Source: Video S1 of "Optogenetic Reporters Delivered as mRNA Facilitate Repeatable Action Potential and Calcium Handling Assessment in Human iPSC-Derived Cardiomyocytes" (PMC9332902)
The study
The authors make chemically modified mRNA encoding fluorescent voltage or calcium indicators, transfect it into cardiomyocytes differentiated from human induced pluripotent stem cells (hiPSC-CMs), and test whether these reporters can be used to follow the cells' electrical activity and calcium handling, in comparison with organic dyes.

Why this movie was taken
It is part of the first tests of the voltage indicator ASAP2f. Living cultured hiPSC-CMs transfected with ASAP2f mRNA are filmed; no drug is mentioned. ASAP2f is a voltage-sensing protein domain fused to a circularly permuted GFP; its green fluorescence depends on membrane potential. Green is the only channel, in a single panel. The methods name an EVOS M7000 microscope with a GFP light cube for live imaging of ASAP2f. The exact cell line, day after transfection, frame interval, duration and scale are not given; no clock or scale bar is visible in the frames supplied.

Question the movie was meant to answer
Does the ASAP2f fluorescence in the transfected cardiomyocytes change over time, and if so, how?

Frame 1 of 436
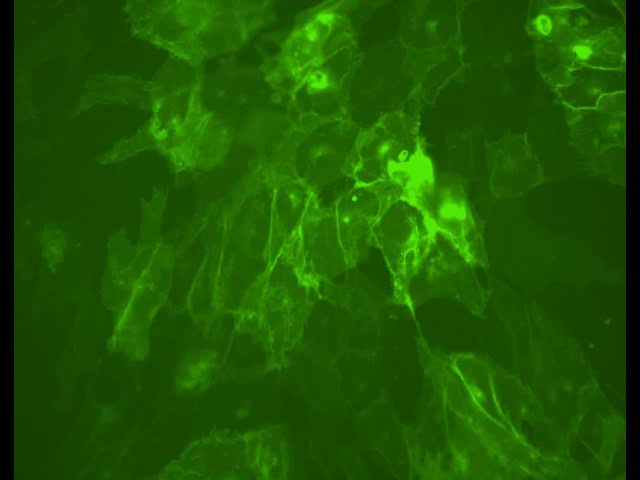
These cardiomyocytes have translated the delivered mRNA and sent much of the ASAP2f protein to the plasma membrane, where it can sense voltage: fluorescence traces cell borders, thin processes and long lines that are probably membrane folds or overlapping edges. Expression is uneven, with strongly labelled cells beside nearly dark ones, as expected if cells took up or translated different amounts of mRNA. Compact bright patches inside several cells are probably reporter held in the secretory pathway or in lysosomes, where it would not report surface voltage. The most intense, saturated cell body may be an overexpressing or rounded-up cell, and clipping there could hide small changes.

hiPSC-CMs typically fire spontaneously: inward sodium and calcium currents depolarize the membrane, calcium entry triggers release from the sarcoplasmic reticulum and contraction, and potassium currents repolarize it. Gap junctions can spread each beat between neighbours. In ASAP sensors, depolarization moves the voltage-sensing domain and dims the attached circularly permuted GFP, so an action potential should appear as a brief loss of fluorescence, followed by recovery.

One frame cannot show whether these cells are resting or firing, since brightness between cells mainly reflects reporter amount. The test is whether each cell's own signal changes rhythmically, and whether any change is separable from contraction moving the membrane.

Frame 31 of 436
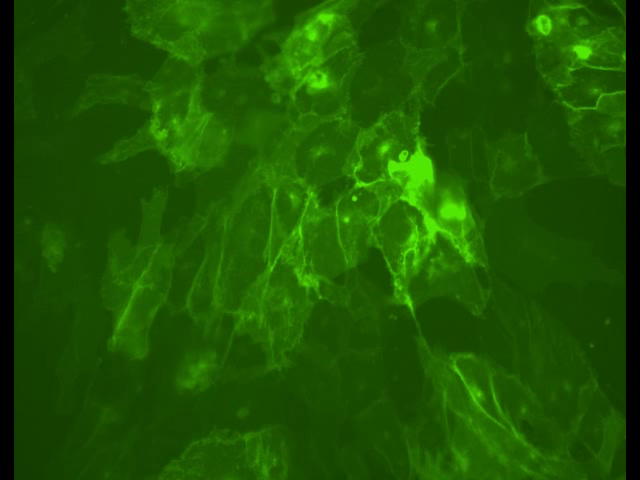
The cells fire no voltage event over this interval. ASAP2f fluorescence along the borders, processes and flat sheets of membrane shows no abrupt dimming and recovery, only a slow, smooth loss of about 2%. Nearly unlabelled areas fade by the same fraction, so this slide is best read as bleaching or lamp drift rather than a change in membrane potential. The cells also hold their shape: the long membrane lines and the contacts around the saturated cell stay in place, so no contraction is visible.

The simplest reading is that these cells are between beats, with potassium conductance probably holding the membrane relatively negative and the sensor in its brighter state. A small, slow diastolic depolarization would be hidden in the bleaching slope, especially where trapped reporter or membrane of non-firing cells adds constant light. The steady cell positions give a useful baseline: a later dimming without displacement would point to voltage rather than movement.

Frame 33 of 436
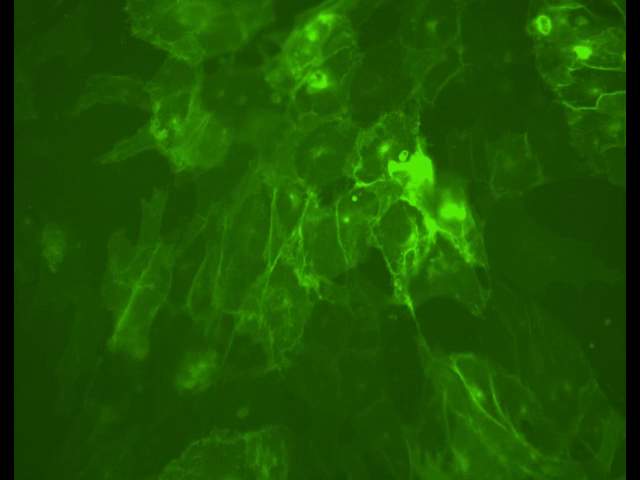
The cardiomyocytes have probably begun a shared depolarization. ASAP2f fluorescence falls by about 4% in the central sheet and 3% in the elongated cell beside it within two frames, while borders and membrane lines keep their positions. Dimming without displacement fits the sensor's response to a positive-going membrane potential better than contraction moving the membrane.

The abrupt onset fits a fast upstroke driven by inward sodium and calcium currents, and gap junctions could explain why several neighbours dim almost together. No order of activation can be seen between cells at this frame rate. Compact internal patches dim too, several of them a little less than the thin sheet, so part of their light probably comes from surface membrane above or below them; the saturated cell is uninformative because of clipping.

Nearly unlabelled areas do not drop in these frames. A lamp fluctuation would have dimmed them by the same fraction, so the loss belongs to the reporter-bearing cells. Recovery, followed by repeats at regular intervals, would strengthen the action-potential reading.

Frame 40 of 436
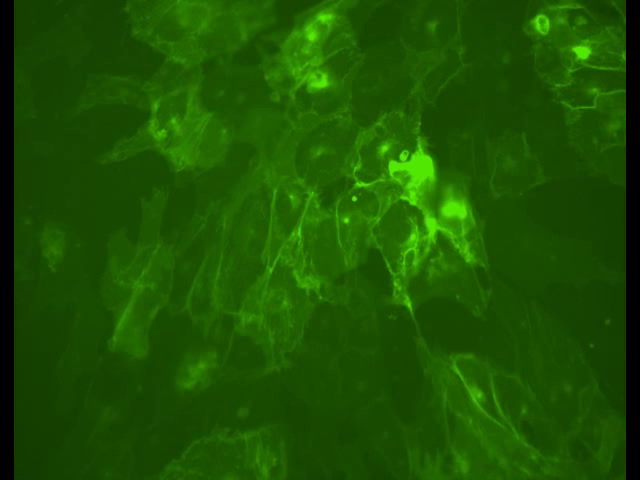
The cardiomyocytes stay depolarized and have begun to contract. ASAP2f fluorescence remains low across the central sheet and the elongated cells, sinking about 2% further rather than recovering. A fast drop followed by a sustained low fits a cardiac action potential plateau, in which L-type calcium current roughly balances outward potassium current. In other work the related ASAP1 and ASAP2s respond to depolarization within 3 to 5 ms (PMC5584994), so a slow sensor is unlikely to explain the delay, though without a frame interval the plateau's duration is unknown.

Movement starts two to three frames after the first dimming and grows over the next few. The membrane lines of the central sheet slide one way while the saturated cell and the cell bordering it shift the opposite way, and the ring-shaped structure in the group beyond moves as well. Opposed shifts in neighbouring cells cannot be stage drift. The order, dimming first and displacement second, fits excitation followed by calcium-driven shortening, although which cells shorten and which are pulled cannot be told.

Nearly unlabelled areas fade only slightly, at the slow rate seen before the beat.

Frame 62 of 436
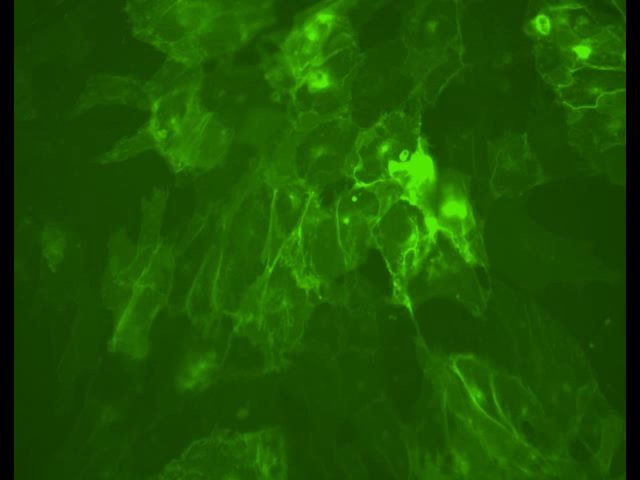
The cardiomyocytes are repolarizing while most are still contracted. ASAP2f fluorescence reaches its lowest level near frame 45 and then climbs across the central sheet and the elongated cell beside it, regaining roughly half of the loss by the end. The recovery is spread over many frames, whereas the dimming took about two. That asymmetry fits a cardiac action potential: a fast upstroke, then a slower return as L-type calcium current inactivates and delayed-rectifier potassium current, probably IKr in large part, pulls the membrane negative.

The contraction peaks during the plateau, and the central lines and the saturated cell are still about four fifths displaced when half the fluorescence is back. Mechanical relaxation therefore lags repolarization, as expected if calcium must be cleared after the membrane has begun to recover. It also shows that the brightening does not simply follow the membrane sliding back.

Nearly unlabelled areas go on fading slowly without recovering, so bleaching continues underneath the voltage signal. A second cycle is still needed to show rhythmic firing.

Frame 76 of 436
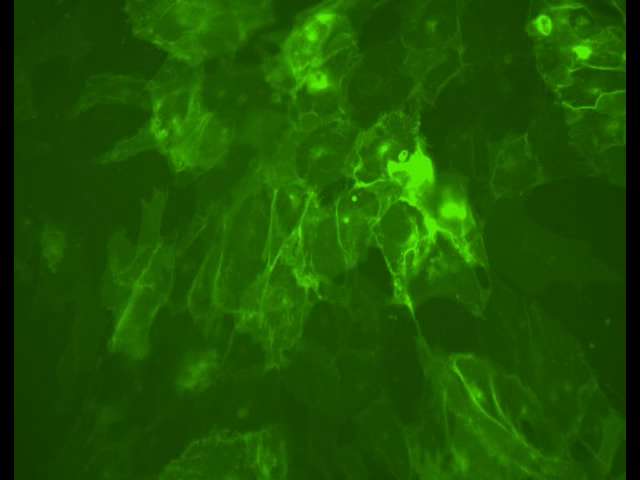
The cardiomyocytes are completing repolarization and relaxing. ASAP2f fluorescence in the central sheet gains nearly 3% more, about the second half of its recovery, then levels off with no new abrupt dimming. A slow approach to a steady level fits the end of an action potential, as calcium current has largely shut off and potassium current holds the membrane negative. IK1 may contribute, although in other work its channel protein Kir2.1 was about sixfold less abundant in hiPSC-CM layers than in adult ventricle (PMC7789971).

Most of the mechanical relaxation falls in this interval: the saturated cell returns and slightly overshoots its resting place, while the lines of the central sheet move about two thirds of the way back. This is expected as SERCA and the sodium-calcium exchanger clear calcium. The cells do not all return together, perhaps because they differ in relaxation speed or pull on one another.

The recovered level remains a little below that before the beat, and nearly unlabelled areas have faded too, so the shortfall is probably bleaching rather than incomplete repolarization. Rhythmicity remains untested.

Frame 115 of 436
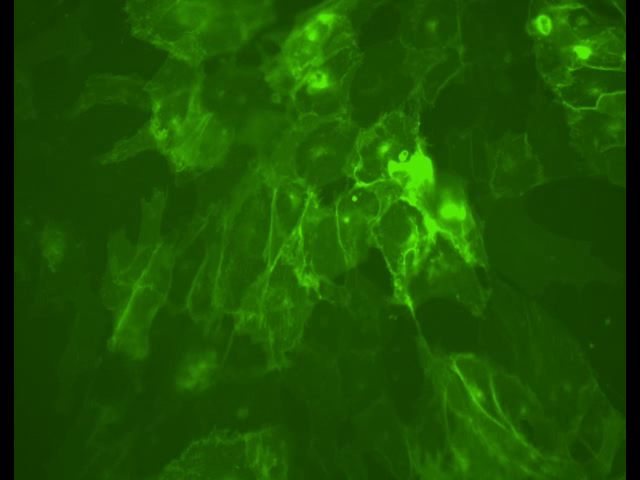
The cardiomyocytes remain in the quiet interval between beats. ASAP2f fluorescence in the central sheet peaks near the start, then slides smoothly by about 2%, with no abrupt drop. Nearly unlabelled areas lose a similar fraction, so the slide is mostly bleaching. The lines of the central sheet finish returning to their resting place in the first ten frames or so, and after that the cells hold almost still.

A level free of abrupt changes fits a diastolic membrane kept negative by outward potassium current. In other work, hiPSC-CMs often drift slowly toward threshold at this stage through funny current and sodium-calcium exchange; a drift of a few millivolts would also dim the sensor slightly, so it cannot be separated here from bleaching.

The earlier low phase lasted tens of frames, so a similar event is unlikely to have been missed. If firing is regular, a cycle should therefore span more than about 80 frames from the first dimming. Only a second abrupt drop can establish rhythm.

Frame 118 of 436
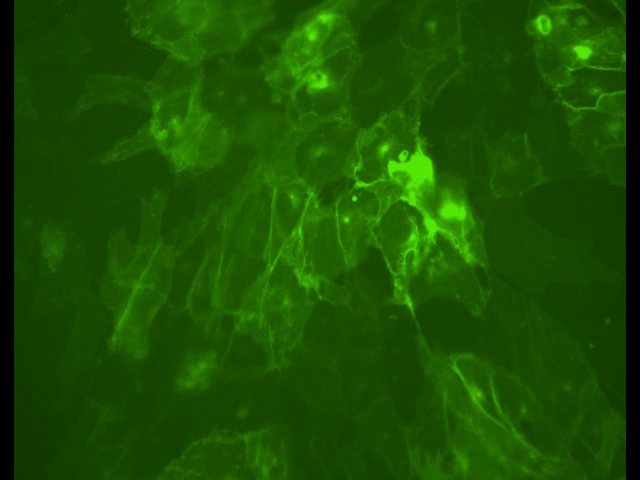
The cardiomyocytes have fired a second time, as far as the reporter shows. After the long quiet phase, ASAP2f fluorescence drops by about 4 to 5% across the central sheet and the elongated cells beside it. The fall comes in two steps within three frames and is still present at the end of the interval, so it resembles the first upstroke rather than flicker. The borders, membrane lines and ring-shaped structure beyond the saturated cell have barely moved, which shows the voltage change preceding shortening, as expected if calcium entry and release must come first.

The two onsets lie about 84 to 85 frames apart, in line with the earlier estimate of more than about 80. Nearly unlabelled areas lose under 1% in the same frames, so neither a lamp fluctuation nor bleaching, which is slow and one-way, can produce the drop. It fits spontaneous firing, probably shared through gap junctions, although one interval cannot prove regularity. A slow recovery like the first, and a third drop near frame 200, would test that.

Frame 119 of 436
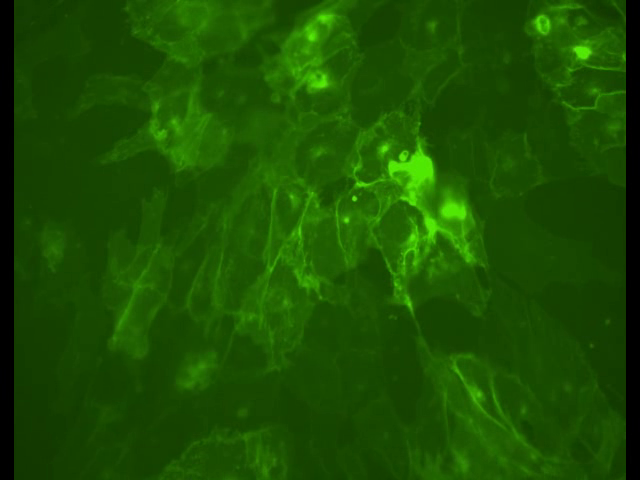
The cardiomyocytes are finishing the upstroke of the second action potential and starting to contract. ASAP2f fluorescence falls about 1% further across the central sheet and around the cells bordering the saturated one, and shows no rebound. A one-frame lamp flicker would be expected to reverse, so the persistence favours sustained depolarization.

A drop spread over a few frames need not mean slow sodium or calcium current. The file holds some frames almost unchanged, which blurs timing by about two frames, and an upstroke falling within an exposure is averaged with the preceding rest; no order of activation can be resolved.

Between these two frames the first clear movement appears: the lines of the central sheet, the saturated cell and the ring-shaped structure beyond it all begin to shift, in different directions, by roughly a third of the displacement reached in the first beat for the first two. The dimming was well under way before this, so depolarization again leads shortening, by only one to three frames. That is the order expected if calcium entry and release couple each action potential to contraction.

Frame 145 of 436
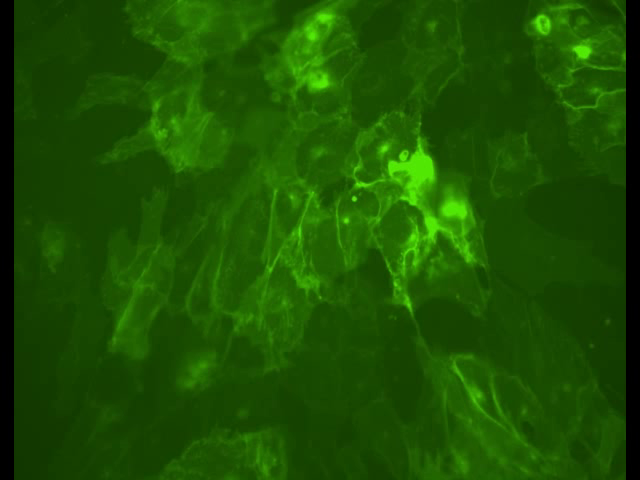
The cardiomyocytes are passing from the plateau of the second action potential into repolarization. ASAP2f fluorescence reaches its low level within a few frames, stays there until about frame 130, then rises gradually across the central sheet and the cells bordering the saturated one, with no abrupt step. About half of the loss is regained roughly 26 frames after the main drop, much as in the first cycle. That repeat favours a stereotyped action potential, with calcium current fading while potassium current gains.

The cells contract fully in this interval. The central lines reach their greatest shift near frame 126 and the saturated cell slightly later, to the same extent as in the first beat, and at the end both are still mostly displaced. A cell with bright internal streaks near the edge of the sheet moves furthest, peaking near frame 137 before it eases back. Coupling between depolarization and shortening has now repeated. The fluorescence falls before the movement and recovers before relaxation, so movement does not account for the signal. The return is incomplete; a steady phase should follow if the cycle repeats.

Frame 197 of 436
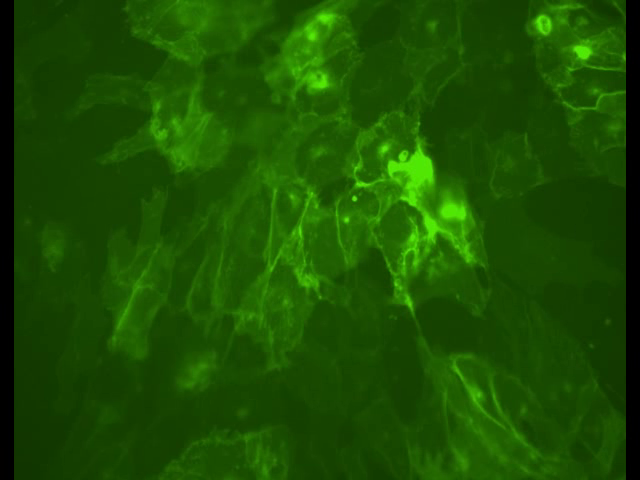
The cardiomyocytes complete their second repolarization and relax into the quiet interval between beats. ASAP2f fluorescence in the central sheet rises about 2% more until near frame 160, then slides slowly down with no new abrupt dimming. The rise fits calcium current having shut off while potassium current pulls the membrane negative; the later slide matches the fading of nearly unlabelled areas and is probably mostly bleaching.

Mechanical relaxation happens early in the interval: the saturated cell is back at its resting place by about frame 152 and the lines of the central sheet by about frame 160. The ring-shaped structure beyond the saturated cell returns too, and the cells then hold almost still, as expected once calcium has been cleared.

About 80 frames have now passed since the second onset, without an early or extra beat. That is compatible with a regular pacemaker rhythm but does not yet establish one; if the 84-to-85-frame interval holds, the next drop should come within a few frames.

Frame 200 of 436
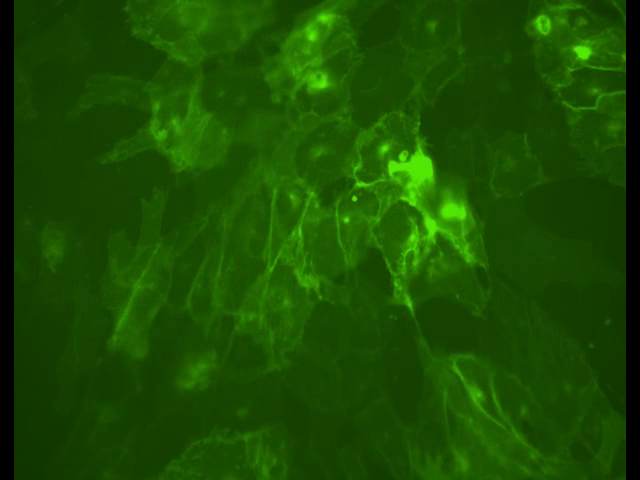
The cardiomyocytes have fired a third time, close to when the first interval predicted. ASAP2f fluorescence falls by about 4 to 5% across the central sheet, the elongated cells beside it and the membrane around the saturated cell, while nearly unlabelled areas change by well under 1%. The fall develops over about three frames. The long membrane lines, the saturated cell and the ring-shaped structure have only begun to shift by the last frame, so depolarization again leads the visible shortening.

This onset follows the second by roughly 81 to 83 frames, nearly matching the first interval. Two similar intervals support a regular spontaneous rhythm, probably set by pacemaker currents such as funny current and sodium-calcium exchange and shared through gap junctions, though the movie cannot identify the currents or a leading cell. A lamp fluctuation would have dimmed cells and nearly unlabelled areas alike, which does not happen. The drop should now persist as a plateau and then recover slowly.

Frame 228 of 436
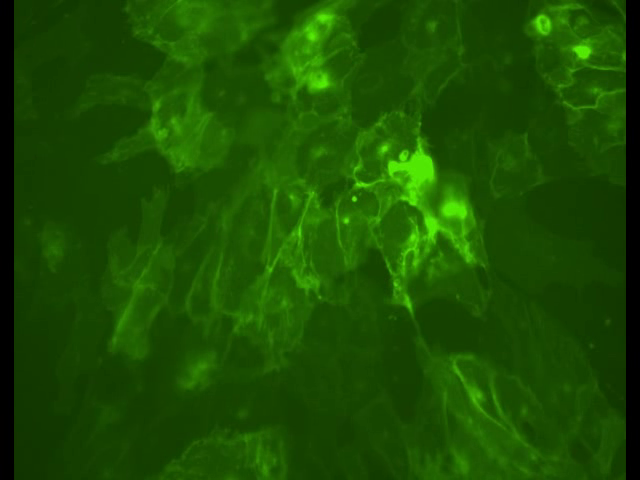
The cardiomyocytes hold the plateau of their third action potential, contract, and begin to repolarize. ASAP2f fluorescence sinks about 1% further to a low near frame 205, stays low, then rises gradually toward the end across the central sheet and around the saturated cell, without an abrupt step. About half of the loss is back by the last frames, close to the timing in the first two cycles. A third fast loss followed by a delayed, slow return fits a stereotyped action potential, with calcium current probably sustaining the plateau until it inactivates and delayed-rectifier potassium current dominates.

The contraction repeats as well. The central lines and the saturated cell shift in opposite senses, reach the same displacement as before about ten frames after the drop, and remain mostly displaced at the end. The ring-shaped structure beyond makes its own smaller, earlier shift. Because relaxation again lags the recovery of fluorescence, the brightening is better explained by voltage than by motion. The return is incomplete, so a steady phase should follow, with a fourth drop expected near frame 282.

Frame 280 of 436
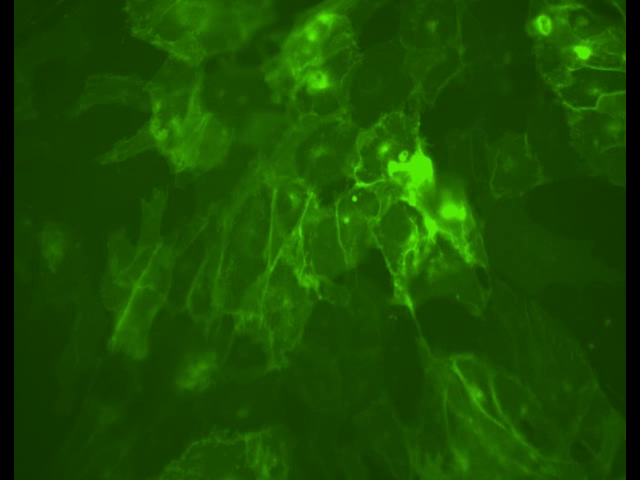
The cardiomyocytes finish their third repolarization, relax, and pass through another quiet interval. ASAP2f fluorescence in the central sheet and around the saturated cell rises about 2% until near frame 242, then slides slowly down alongside nearly unlabelled areas, so the slide is probably mostly bleaching. No early or extra beat is visible; a very slight dip in the last frame may be the start of the next one. This fits potassium current holding the membrane negative while, as known from other hiPSC-CMs, pacemaker currents slowly bring it back toward threshold; that drift is not resolved here.

Relaxation follows repolarization as in the earlier beats: the saturated cell returns by about frame 236 and the central lines by about frame 245, after which the cells hold almost still. The ring-shaped structure ends close to its position before the beat.

About 80 frames have passed since the third onset, so if the rhythm holds, the fourth depolarization is due within a few frames.

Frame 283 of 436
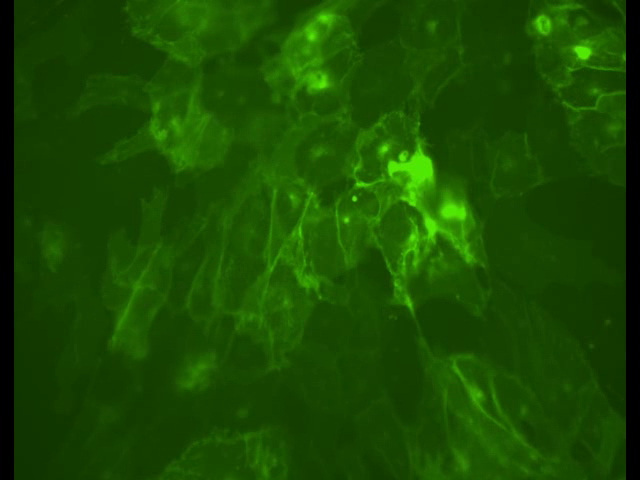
The cardiomyocytes have fired a fourth time, when the rhythm predicted. ASAP2f fluorescence falls by about 4 to 5% over about three frames across the central sheet, with similar losses in the neighbouring elongated cells and the membrane around the saturated cell. Nearly unlabelled areas do not change. The borders, long membrane lines and ring-shaped structure have hardly moved, so the dimming again comes ahead of visible shortening.

This onset follows the third by roughly 82 to 83 frames, giving three nearly equal intervals. Such regularity fits a pacemaker cycle in which each repolarization resets the membrane and a slow diastolic drift returns it to threshold, though the drift itself is not resolved. Because the labelled cells dim within the same few frames on every beat, electrical coupling is likely, but no leading cell can be identified. A periodic illumination change would have dimmed the unlabelled areas as well and can be set aside. This drop has yet to show its plateau and slow recovery; a fifth would be due near frame 365.

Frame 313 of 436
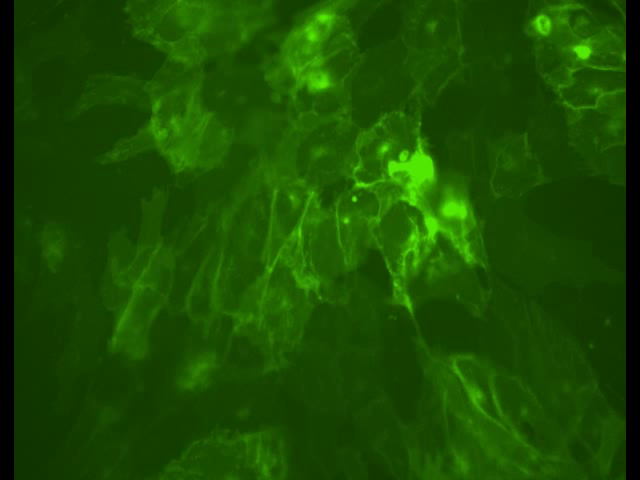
The cardiomyocytes pass through the plateau of their fourth action potential, contract, and begin to repolarize. ASAP2f fluorescence sinks about 2% further, stays low across the central sheet and around the saturated cell for roughly the first half of the interval, then rises gradually, with no abrupt step. About half the loss has been regained 28 to 30 frames after onset, as in the earlier beats.

The cells therefore repeat the duration of the action potential as well as its spacing, with the low phase taking roughly a third of each cycle. Such consistency suggests that calcium-channel inactivation and delayed-rectifier potassium current recover similarly between beats, though the movie does not separate these currents.

The movement repeats too. The central lines and the saturated cell reach full displacement within about ten frames of the drop and are still mostly displaced at the end, while the ring-shaped structure beyond makes its brief shift and returns sooner. Each action potential is thus followed by a contraction of the same size, and relaxation trails the voltage recovery. The return of fluorescence is incomplete, so a steady phase should follow.

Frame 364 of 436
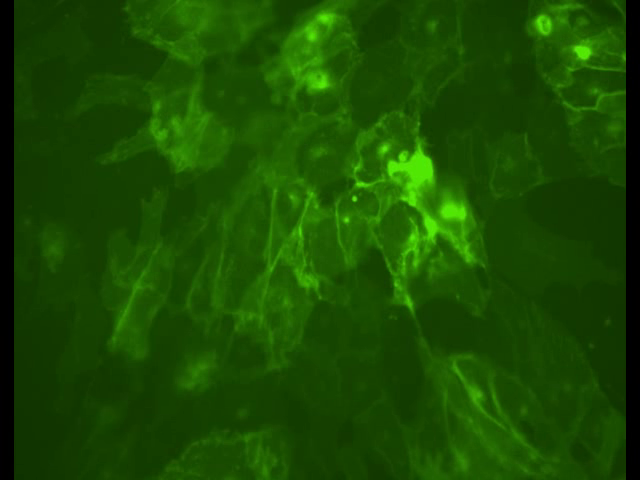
The cardiomyocytes finish their fourth repolarization, relax, and return to the quiet interval between beats. ASAP2f fluorescence in the central sheet and around the saturated cell rises about 2% until near frame 325, then slides slowly, with no abrupt drop by the end. No early or extra beat is visible, so the cells again pair a recovery phase with a long diastole, as expected if potassium current holds the membrane negative until slow pacemaker currents bring it back to threshold.

The resting level is now about 10% lower than just before the first beat, and nearly unlabelled areas have faded by more than that. This steady loss is best read as bleaching, possibly with some lamp drift; it does not alter the size of the voltage dips or the rhythm. The saturated cell returns to rest by about frame 322 and the central lines by about frame 330, after the fluorescence has recovered, and the cells then stay still.

Just over 80 frames have passed since the fourth onset, so a regular rhythm predicts the fifth depolarization almost immediately.

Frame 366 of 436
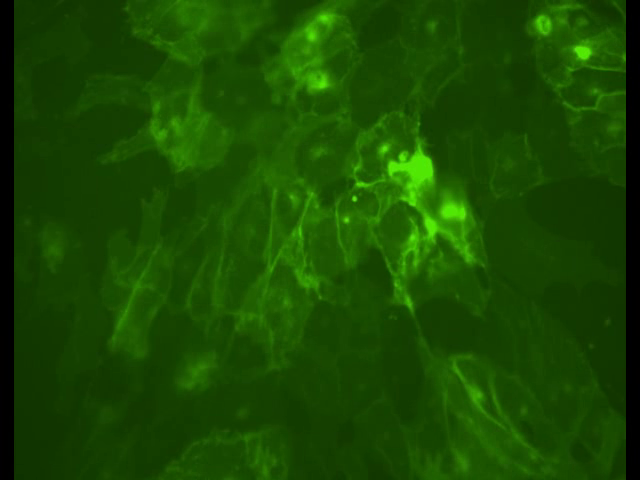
The cardiomyocytes have fired a fifth time, just when the rhythm predicted. ASAP2f fluorescence falls by about 4 to 5% within two frames across the central sheet, and by nearly as much in the membrane next to the saturated cell. Borders and long membrane lines have only just begun to shift, so the dimming again leads the shortening.

This onset follows the fourth by roughly 83 frames. The five onsets now give four nearly equal intervals, between about 82 and 85 frames, as expected if each repolarization resets the membrane and slow inward pacemaker current returns it to threshold at a steady pace. The fall is as small as before. In other work ASAP1 lost about 17% and ASAP2s about 29% per action potential in hiPSC-CMs (PMC5584994); here, reporter held inside cells and background light probably dilute the change. Nearly unlabelled areas do not dim in these frames, which shows that the lamp is not the cause. Plateau and slow recovery should follow.

